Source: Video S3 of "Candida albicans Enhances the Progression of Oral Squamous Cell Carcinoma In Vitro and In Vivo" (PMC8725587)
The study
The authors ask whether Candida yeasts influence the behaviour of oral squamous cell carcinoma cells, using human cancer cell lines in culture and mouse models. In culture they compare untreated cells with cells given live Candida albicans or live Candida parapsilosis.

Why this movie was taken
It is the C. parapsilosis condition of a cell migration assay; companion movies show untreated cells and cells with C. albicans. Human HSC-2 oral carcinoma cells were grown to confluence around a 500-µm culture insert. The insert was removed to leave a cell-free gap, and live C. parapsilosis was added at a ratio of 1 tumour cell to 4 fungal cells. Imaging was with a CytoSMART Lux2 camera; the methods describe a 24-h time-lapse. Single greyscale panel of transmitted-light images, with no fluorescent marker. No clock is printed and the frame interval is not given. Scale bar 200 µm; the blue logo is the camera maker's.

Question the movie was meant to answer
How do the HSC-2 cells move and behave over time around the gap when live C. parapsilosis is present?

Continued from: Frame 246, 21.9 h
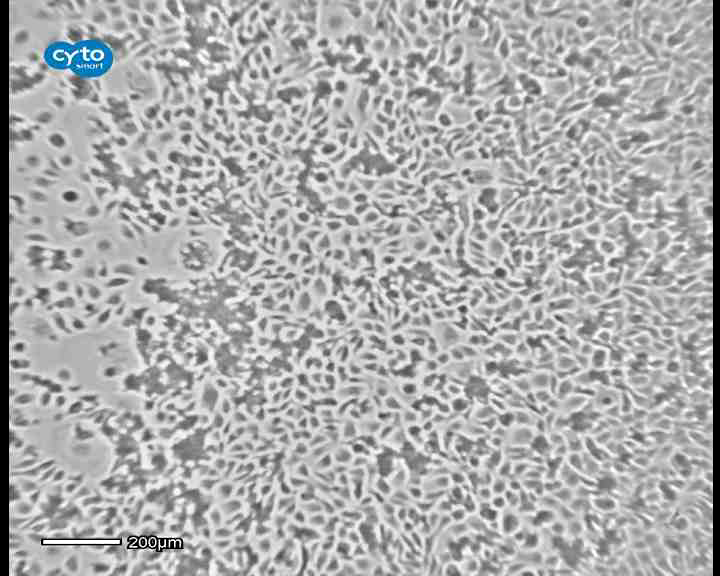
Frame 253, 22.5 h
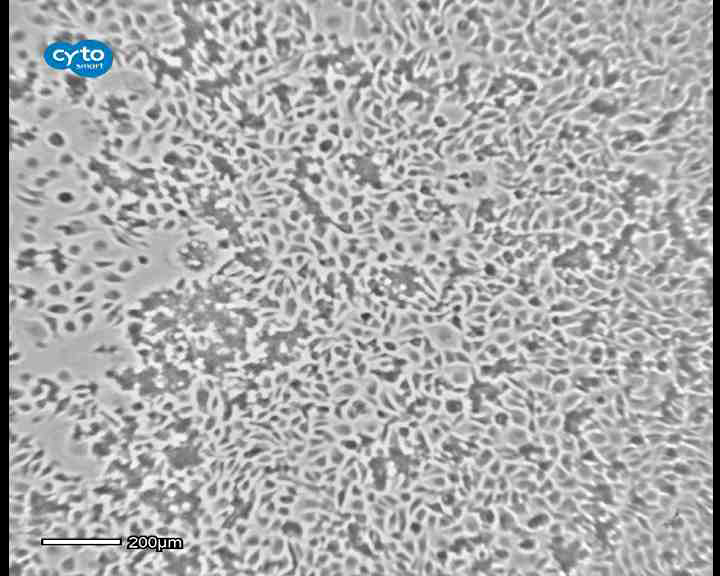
The HSC-2 cells pack further along the seam while moving about 25 µm with the flow. From about 22.1 h, neighbouring patches beside the granular cell join into one cluster roughly 300 µm across, and the small protruding group is absorbed into its broad edge. This supports reading that group as part of the crowd rather than an escape.

Many bright, rounded spots break up the cluster's smooth texture, and a similar spotted cluster forms deeper in the dense sheet. Probably cells are rounding and lifting, or gaps are opening as they contract. The spots' appearance within tens of minutes is too fast for yeast growth alone, and most look larger than single yeasts, though gathered yeasts remain possible. No filaments emerge.

Farther along the seam, small cells advance about 60 µm across ground held by a large flat cell, whose pale edge disappears beneath or ahead of them. They may be crawling over it, or it may be retracting, so these large cells are not absolute barriers. The granular cell stays put.

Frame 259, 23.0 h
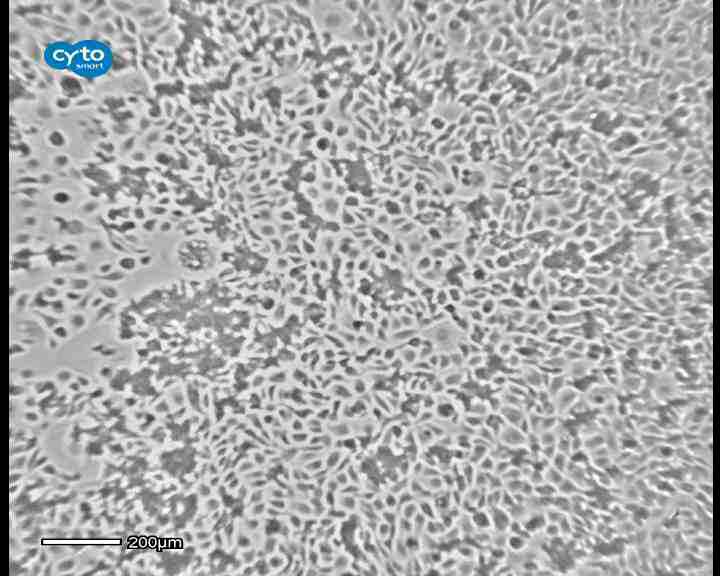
The HSC-2 cells keep regrouping while the crowded front advances slowly, by about 25–30 µm on both sides of the granular cell. In the broad cluster beside that cell, most rounded spots give way from about 22.7 h to smooth patches split by elongated bright spaces. The spotted cluster deeper in the dense sheet also becomes mostly smooth by 23.0 h. This change within half an hour favours gaps or raised cell edges opening and closing as cells contract and repack, rather than cells lifting away for good. The smooth patches themselves remain, and yeasts could lie within them; no filaments emerge.

Between two smooth patches behind the seam, a pale, spread cell becomes evident from about 22.7 h, with small cells around it and a patch curving along one side. It may be spreading, or being uncovered as neighbours part; no division is seen.

The granular cell holds its position while its vesicle-like spots rearrange, which suggests a still-dynamic interior. Its stillness, with the crowd moving past on either side, makes the front's slow progress plain.

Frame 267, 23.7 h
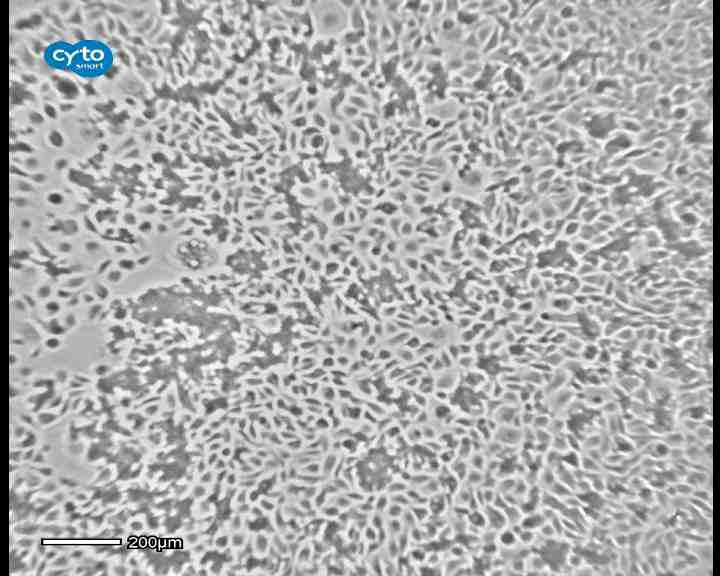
The HSC-2 front advances unevenly: much of it gains only about 15–30 µm, but where the broad cluster borders a large flat cell its edge moves roughly 50–60 µm across that cell's pale area. By about 23.4 h it takes in a pair of small dark bodies that had lain on or in the flat cell, almost unmoved, for hours. A darker spot there, perhaps the flat cell's nucleus, shifts only about 10 µm ahead of the cluster. Small cells are therefore probably crawling over the flat cell more than it is withdrawing. This again shows that large cells slow the flow without fully blocking it.

Behind this edge, cells pack into one smooth, sharply bounded patch by about 23.4 h, while bright gaps still divide the cluster's rear, probably through uneven contraction and adhesion. The pale cell between two smooth patches becomes hard to follow as small cells crowd over its area, favouring temporary uncovering over new spreading.

The granular cell holds its position and keeps its vesicle-like spots. Spots also come and go in deeper clusters without filaments, so yeast there remains unproven.

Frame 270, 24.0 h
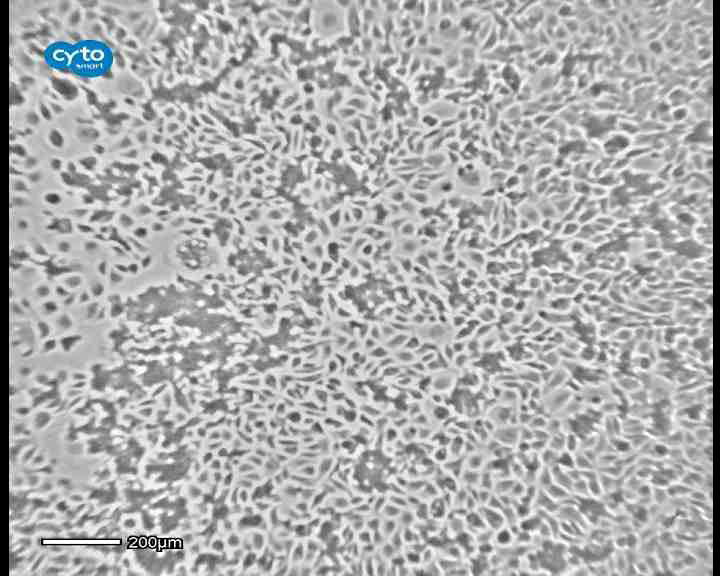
The HSC-2 cells rearrange around a front that gains under 10 µm along most of its length in this last short interval: the broad cluster's faster advance across the flat cell stops, and its smooth patch holds its edge. Behind that patch, the cluster breaks further into narrow dark strips separated by bright gaps, while a cluster deeper in the dense sheet becomes darker and more sharply bounded by 23.9 h. Loosening in one place while another compacts again fits local contraction and changing cell contacts.

From 23.8 h, a dark cell on the sparse side stretches along the large flat cell's far margin. By 24.0 h it is triangular and lies roughly 40 µm farther over the pale area. It is probably crawling across the flat cell, although that cell may be withdrawing, so movement here is not only outward from the dense sheet.

The granular cell keeps its position and spots. By 24 h the gap is closed, with no filaments. Smooth dark patches are widespread, whereas an untreated layer watched long after closure develops almost none, so yeast growing among the cells, or tumour cells clumping because of it, remains likely but unproven.

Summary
HSC-2 cells close the cell-free gap mainly by collective crawling and spreading. In epithelial sheets generally, a free edge triggers actin-driven protrusion and adhesions carry followers along; no molecules are labelled here. For about 4 h both sheets change shape but hardly advance. The dense sheet then elongates, bulges forward from about 4.6 h, and by 9 h advances along most of its margin. The looser sheet, with its large flat cells, contributes mainly at one end. Bridges form at about 9.6–11.7 h and the last pocket closes at about 16.7–17.3 h.

Closure does not stop the flow. The dense sheet keeps streaming toward the sparse side to the end: a flat cell carried in it moves about 250 µm after closure. Between 18.7 and 24.0 h the crowded edge advances roughly 225 µm below the granular cell and somewhat more above it. Dark, smooth patches spread through the layer meanwhile. Division may contribute, but none was resolved.

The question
With live *C. parapsilosis* added, HSC-2 cells still migrate and close the gap, after a delay and asymmetrically, with cells from the dense side continuing into sparse territory (frames at 0.0 and 15.2 h, then 18.7, 21.9 and 24.0 h). The untreated companion movie closes a similar gap at about 6.7 h by its printed clock, with both sheets advancing from 2–3 h. Its cells also keep flowing after closure, then slow. The *C. albicans* movie shows spreading filamentous colonies and a gap still not filled at 23.3 h. So closure here is later than untreated. The hours used here assume 24 h in total; if this movie shares its companions' 5-min interval, it spans about 18 h and closes near 13 h, which is still late, and its peak flow would match the untreated cells at roughly 70–80 µm/h. The lag would then lie mainly in starting. One field of each, with a sparser sheet on one side here, cannot show that the yeasts cause it.

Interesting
1. Dark patches change shape within tens of minutes yet become steadily more widespread between 15.2 and 24.0 h, while the untreated layer shows almost none. Yeast growing among the cells, or tumour cells clumping in response, could explain them. The lack of filaments is no argument against yeast, since *C. parapsilosis* grows mostly as yeast at 37 °C on glucose [PMC9241547]. I am confident of the increase, not its cause. Labelled yeast, nuclear and death markers, and confocal stacks would separate these.

2. The vesicle-bearing granular cell moves only about 30 µm in 24 h while neighbours pass it; other large cells embedded in the dense sheet are carried along. It may be strongly adherent, polyploid or senescent. Its stability is clear; its identity is a guess. DNA content, senescence, lysosome and focal-adhesion markers, plus traction microscopy, would test this.

3. A dark, rounded cell on the sparse side moves steadily about 160 µm away from the seam between 15.2 and 24.0 h. Shared flow, pushing or independent crawling could explain it; sparse-side cells around it drift the same way, more slowly than the dense sheet. The granular cell's stability argues against stage drift. Two-colour sheets, cell tracking and blocked division would help distinguish these.

